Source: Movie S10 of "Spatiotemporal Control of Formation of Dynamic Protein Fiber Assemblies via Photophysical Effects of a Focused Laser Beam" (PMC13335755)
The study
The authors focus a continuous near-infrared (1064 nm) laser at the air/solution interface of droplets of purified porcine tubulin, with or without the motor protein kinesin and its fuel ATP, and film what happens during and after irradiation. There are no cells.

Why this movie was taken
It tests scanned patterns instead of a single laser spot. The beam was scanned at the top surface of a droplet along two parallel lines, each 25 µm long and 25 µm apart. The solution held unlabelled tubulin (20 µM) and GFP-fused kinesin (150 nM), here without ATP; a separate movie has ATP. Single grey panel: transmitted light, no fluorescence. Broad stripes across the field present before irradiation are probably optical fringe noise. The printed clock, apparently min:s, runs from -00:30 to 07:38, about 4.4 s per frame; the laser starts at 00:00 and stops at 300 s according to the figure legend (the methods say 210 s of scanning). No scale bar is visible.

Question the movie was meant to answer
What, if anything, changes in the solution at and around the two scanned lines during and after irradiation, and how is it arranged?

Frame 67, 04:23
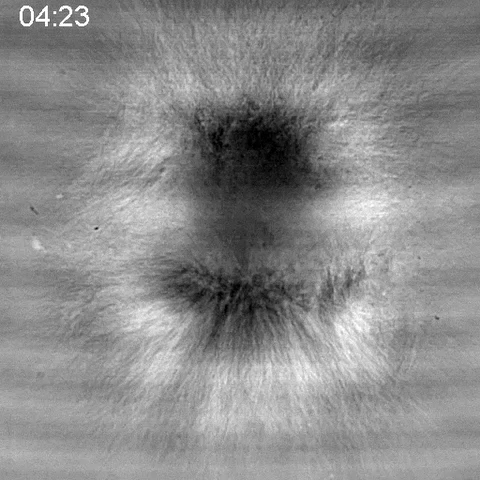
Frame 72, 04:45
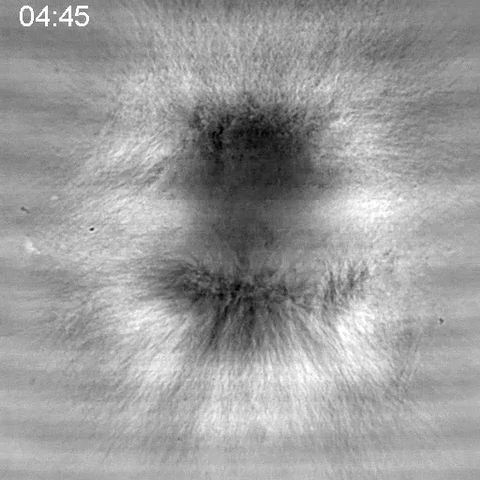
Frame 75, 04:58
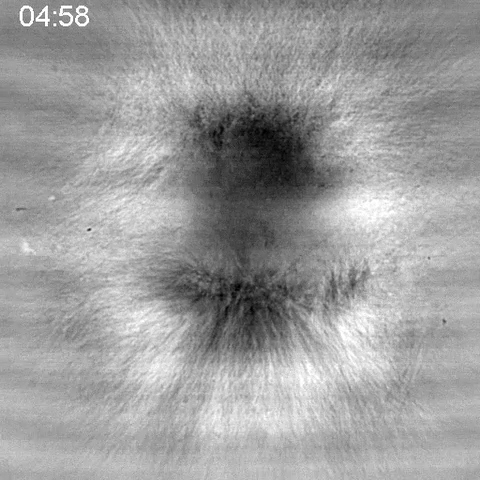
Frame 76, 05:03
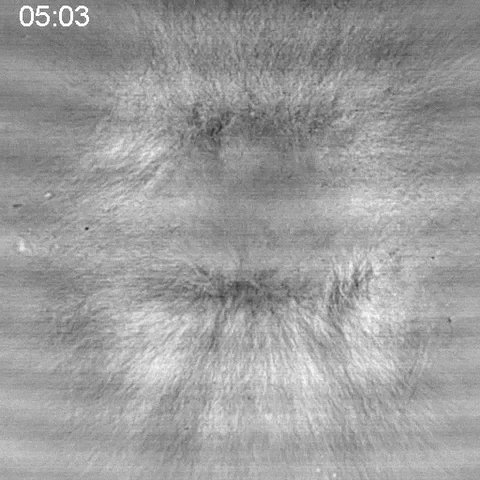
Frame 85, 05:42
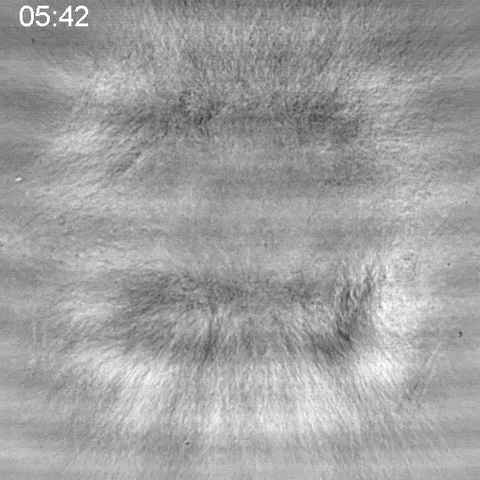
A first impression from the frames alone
The fibre network springs outward when the beam goes off, quickly and then more slowly. Seen: after the stop between 04:58 and 05:03, flank particles and core texture step outward several times faster than before, then slow within about 40 s. With 25 µm line spacing, a left-rim particle covers roughly 5 µm by 05:42. Known: tubulin addition should not speed up abruptly when the beam stops. Inference: beam forces or heat-driven inward flow were holding a crowded network compressed, so it stored elastic or osmotic stress. A vanishing thermal lens could explain the first step but not tens of seconds of movement. Surface-tension flow during cooling remains the main rival.

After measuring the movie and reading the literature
Fibre network springs outward when laser stops
In one movie, when the heating and trapping laser is switched off, a microtubule-like network abruptly expands about four times faster than while it was growing, mostly by stretching its centre, and settles over about 15-20 s to a slow steady expansion; why it does so is untested.

What is missing comes first. No bead control, power step, re-irradiation or z-stack exists, so the cause of this motion is inferred. The clean measurement is one laser stop in one movie.

In that movie the fibre network does jump outward when the beam stops. I tracked 182 texture patches between frames with a method that recovers imposed dilations. In the last 40 s of irradiation the network dilated by 0.37 +/- 0.09 % per frame. In the interval containing the stop this rose to 1.59 %, then decayed with a time constant of 14-18 s to a plateau of about 0.52 %. Kymographs show the same kink. The excess over 45 s is 6.5 % against the pre-stop baseline, or about 5 % against the later plateau.

The burst stretches the centre. Excess strain is about 10-11 % inside roughly 95 px (15 um) and within about 2 % of zero beyond 110 px, whereas growth during irradiation is spread evenly. This suggests a compressed core being let go, and argues against a smooth dome flattening. A vanishing thermal lens could corrupt only the first interval, and 5.3 of the 6.5 % comes later. Faster polymerisation is unlikely, since cooling slows it and rim growth cannot stretch the core.

Several results count against a simple story. Focus shifts just after the stop, so there is some vertical movement, and funnel-shaped relaxation is not excluded. Core GFP-kinesin first rises and starts to fall only about two frames after the burst begins, so its loss is not shown to drive the swelling. Core flicker correlates modestly with apparent strain in the innermost bin (r 0.45). Expansion continues afterwards, so relaxation is not the whole motion. What held the core (light force, crowding or inflow) cannot be separated.

Of five other movies opened, one repeats the burst: the same pattern with ATP, with poor matching and active motors. Its radial profile was not tested. Single-spot movies S1 and S4 fold, tumble or drift and show release without measurable recoil.

The paper already names the idea: single-spot aggregates were 'mechanically released from the optical forces and exhibited elastic deformation and position shift'. It does not mention it for the line pattern, and Figure 5 shows only before and after stills. What is left as new is the kinetics, the central location and the continued expansion without ATP, in one movie. I hold the stored-stress reading at about 45 %.

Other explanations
(1) Vertical relaxation: network or droplet surface dimpled, domed or held at the focus, then flattening or tilting. About 25 %. For: focus changes at 76-77; S1 folds like an umbrella; the paper reports position and focus shift. Against: a smooth dome opening should strain the steep rim most, but excess strain is central. A cone or funnel is not excluded; no z-stack exists.
(2) Flow or surface tension on cooling. About 20 %. For: heating must drive convection; there is no independent tracer, since the few rim particles I followed by eye appear to move with the network. Against: heat lowers surface tension, so surface flow is outward while heated (general physics; a check describes the low-tension area expanding). Removing it should relax inward. Stopping an inward return flow below the surface gives the observed sign, but is then one way of releasing compression.
(3) Thermal lens or magnification change as the whole cause. About 5 %. It can affect the first interval only, when core darkness vanishes (about +61 grey levels). Core flicker versus apparent strain during irradiation: r 0.24 overall, 0.45 in the innermost bin, so some optical contribution there is possible.
(4) Faster polymerisation. About 3 %. Cooling slows it, and rim growth cannot displace core texture.
(5) Thermal contraction. Wrong sign, and well below 1 %.

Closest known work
Nearest, opened: PMC13335755, the source itself. Same system; states elastic deformation on release, in words, for single spots. Left as new: a strain rate and decay time, the radial profile, the two-line pattern, and continued expansion without ATP in one movie (the paper says 'no significant change' afterwards for single spots).
PMC5054428 (opened at passages): laser-driven Marangoni flow and interface bending; bears on the flow rival, no fibre network.
Abstract openings only, not opened: PMC9464242 (optical assembly of gold particles at an interface), PMC10048562 (gel particles under osmotic compression, same physical kind), PMC5207775 (aster growth), PMC9146747 (nanoparticle accumulation and release by light).
Six searches showed no measured post-laser recoil of a microtubule network; they match titles and abstracts only.

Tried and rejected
Whole-frame differences mainly showed loss of the dark core, so patch tracking replaced them. Thermal lens as sole cause rejected: 5.3 of 6.5 % excess remains without the first interval. Smooth dome flattening disfavoured, not excluded in other shapes. Core flicker as a mimic: weak overall (r 0.24), r 0.45 in the innermost bin. S1 and S4 do not support an in-plane recoil: they fold, tumble or drift; S4 releases at printed clock about 06:00 against 300 s in the legend (its clock starts at -01:00). Pre-irradiation frames give no usable texture null (ncc 0.40), so the null is the late irradiated baseline; earlier irradiated frames were somewhat faster (0.3-0.6 %). Rim particles could not serve as free tracers. Not possible here: inert beads, power step, re-irradiation, z-stack.

